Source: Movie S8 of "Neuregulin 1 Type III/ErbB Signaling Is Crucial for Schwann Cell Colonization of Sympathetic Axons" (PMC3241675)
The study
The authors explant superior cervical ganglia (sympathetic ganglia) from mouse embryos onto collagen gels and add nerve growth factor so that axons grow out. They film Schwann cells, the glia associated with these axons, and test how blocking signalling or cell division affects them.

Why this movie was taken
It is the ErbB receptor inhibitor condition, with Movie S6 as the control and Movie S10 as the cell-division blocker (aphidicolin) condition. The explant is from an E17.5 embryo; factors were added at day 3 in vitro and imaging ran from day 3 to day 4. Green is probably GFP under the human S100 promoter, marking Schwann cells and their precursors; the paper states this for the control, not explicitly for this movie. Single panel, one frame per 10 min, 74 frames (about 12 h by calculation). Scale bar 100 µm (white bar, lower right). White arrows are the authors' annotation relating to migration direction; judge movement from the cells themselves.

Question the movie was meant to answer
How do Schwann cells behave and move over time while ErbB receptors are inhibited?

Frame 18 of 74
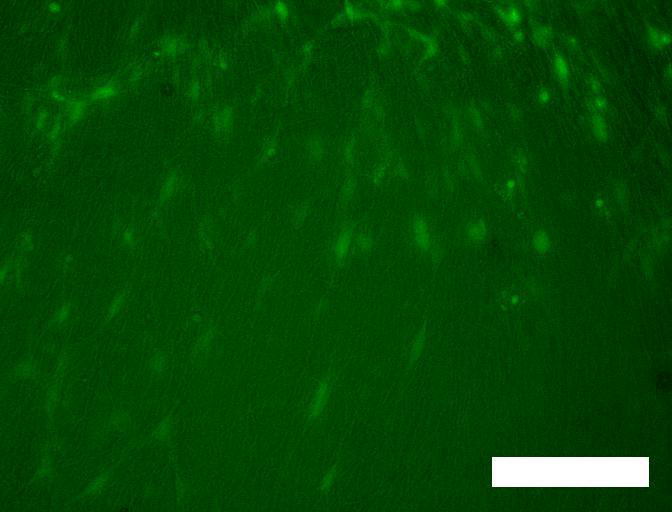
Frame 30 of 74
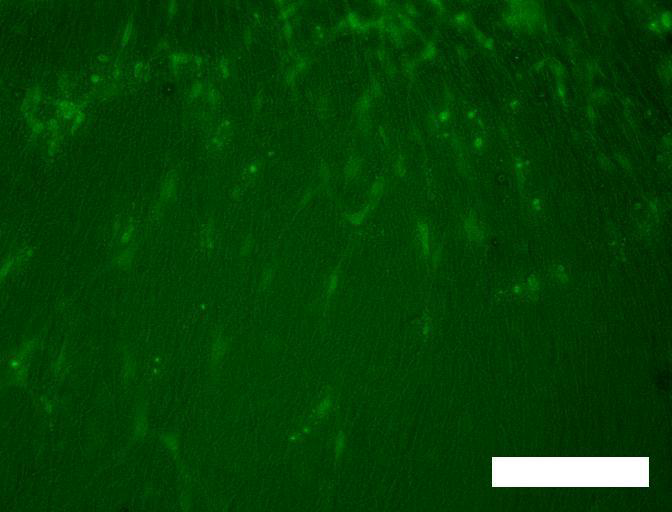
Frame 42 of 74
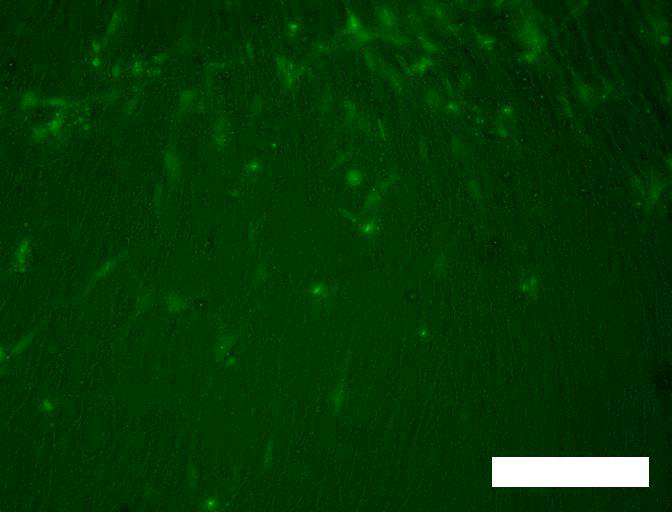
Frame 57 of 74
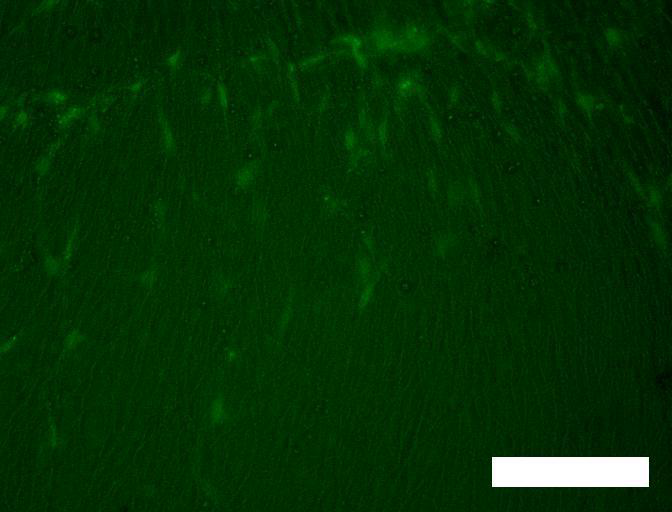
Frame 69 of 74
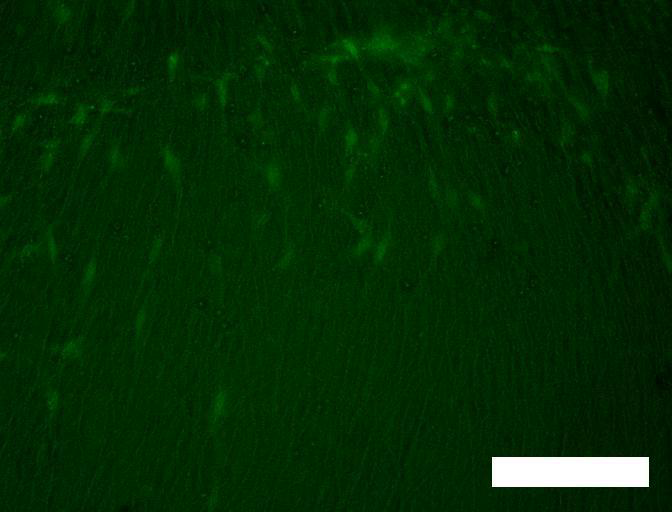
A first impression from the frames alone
The early cord, the granular network and the late cell chain lie on much the same arc. Seen: a crosswise arc of labelled cells is present by frames 9-15, is lumpy and granular at about frames 23-42, and is again a chain of smooth cells at frames 46-74 in nearly the same place. The notes treat these as successive events. Inference: cells die and are replaced along a persistent unseen structure, such as a gel ridge, the explant rim, a crossing nerve bundle, matrix or unlabelled cells. This would be a barrier or adhesive line independent of ErbB, and it could explain poor resupply of the outgrowth better than lost directional bias. Focus drift sharpens the chain late but does not explain why its position recurs.

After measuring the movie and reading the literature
One drifting strand, not a fixed line
In one cultured ganglion, a thin line of glowing glial cells lying across the nerve fibres appears to be one lasting strand whose left end stays put while its middle drifts about 26 micrometres away from the ganglion in 11 hours; one cell crosses it toward the ganglion, but whether it hinders outward-moving cells is untested.

Two limits come first. Nothing stains the structure, and no other movie shows the same arc, so its nature, cause and link to ErbB inhibition are untested. Everything below concerns one strand in one explant.

The question was whether an early cord of Schwann cells, a granular network and a late chain lie on one persistent line that blocks outgrowth.

The line is real. A band of GFP cells crosses the axons near the top of the field from about frame 9 to the end. In 6 of 6 windows from frame 39 a fine line joins the cell bodies on the left limb, with contrast 0.042-0.063 against at most 0.026 elsewhere. In 2 of 2 windows before frame 21 it is no stronger than chance, and at frames 21-38 it is intermediate, so early continuity there rests on cells alone.

It is not fixed. The left end stays at y 98-103, but the apex moves from y 7 to 48 px, about 26 µm at 2.5 µm/h, more than a 17 µm cell body. The camera is not moving. Fine texture at and above the apex shifts 22-31 px with it, while texture just below moves about 4 px and the low field -6. In short tracks 25 of 32 apex patches go outward, against 97 outward and 84 inward of 240 lower down. Below the apex, 22 of 43 go outward and 12 inward, so a wide carried patch is not supported. A fixed ridge or focus drift does not explain the local shift; axon striations on both sides exclude the explant rim.

Death and replacement along the line is not shown. The apex band is bright in 66 of 66 frames, and the left cluster also persists, but single cells were not followed through the granular phase.

The barrier idea stays open in the direction that matters. One cell crosses toward the ganglion, frames 42-66, then turns back without recrossing. No outward crossing was clear and one was ambiguous. The line is passable inward; outward hindrance is neither shown nor excluded. In the paper, blocking caspases restores migration distance despite the inhibitor, which points to cell loss as the reason for poor colonisation.

A crossing axon bundle or joined glial processes fits best (inference). No clear equivalent was found in the GFP movies S1, S6 and S10, which show other fields, and S6 and S10 do contain crossing fibres. All five source figures were viewed; none shows the arc. Crossing, tensed and displaced axon bundles are known in other explants. The finding is a modest correction: one strand, anchored at the left, drifting at the apex.

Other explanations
1. Successive separate chains near each other, 20%. For: early left limb has no measurable line and lay 25-45 px nearer the ganglion. Against: apex band and left cluster are continuous.
2. Fixed gel ridge, 7%. For: left end fixed. Against: apex moves 26 µm while the low field does not; no refractive edge seen.
3. Explant rim, 3%. Against: axon striations and cells on its ganglion side.
4. Focus drift making the line appear, 15% as sole cause of the late thin line. For: background dims and striations sharpen late. Against: does not give a smooth local 26 µm shift.
5. Barrier to outward cells, untested: 1 inward crossing, 0 clear outward, 1 ambiguous. The paper's caspase rescue (Fig 4C) favours cell loss as the cause of poor colonisation, in other explants.

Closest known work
Nearest opened: PMC5478281 (passages) and PMC4699001 (opened): explant axons cross, zipper, are under tension and are displaced when the explant pulls. Same: crossing bundles and shifting shafts in explant outgrowth. Differs: olfactory axons on a flat substrate, no ErbB inhibitor, zipper vertices 0.2-1 µm/min against about 0.04 µm/min here.
PMC3241675 (opened): same movie; death, halted migration and caspase rescue; no strand.
PMC3445819 (passages): same SCG assay with PP2; no strand in the passages read.
PMC5544698: abstract seen in search only; bulk forward translation of axon contents.
PMC3544780 could not be opened.
Left as new: only this one strand, with cells on it, drifting at its apex during ErbB inhibition.

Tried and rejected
Raw phase correlation can lock onto dust; repeated after removing the static pattern, in tiles; long-lag tiles were noisy (NCC 0.2-0.6). Whole-arc path tracing jumped between cells. Middle track after frame 42 follows a migrating cell. Transverse search in S6/S10 uninterpretable. Right flank (x over 460) not traced. My first claim that the second band proves a wider carried patch was dropped after a check. My first claim that one crossing refutes a barrier was narrowed: it was ganglion-ward only.

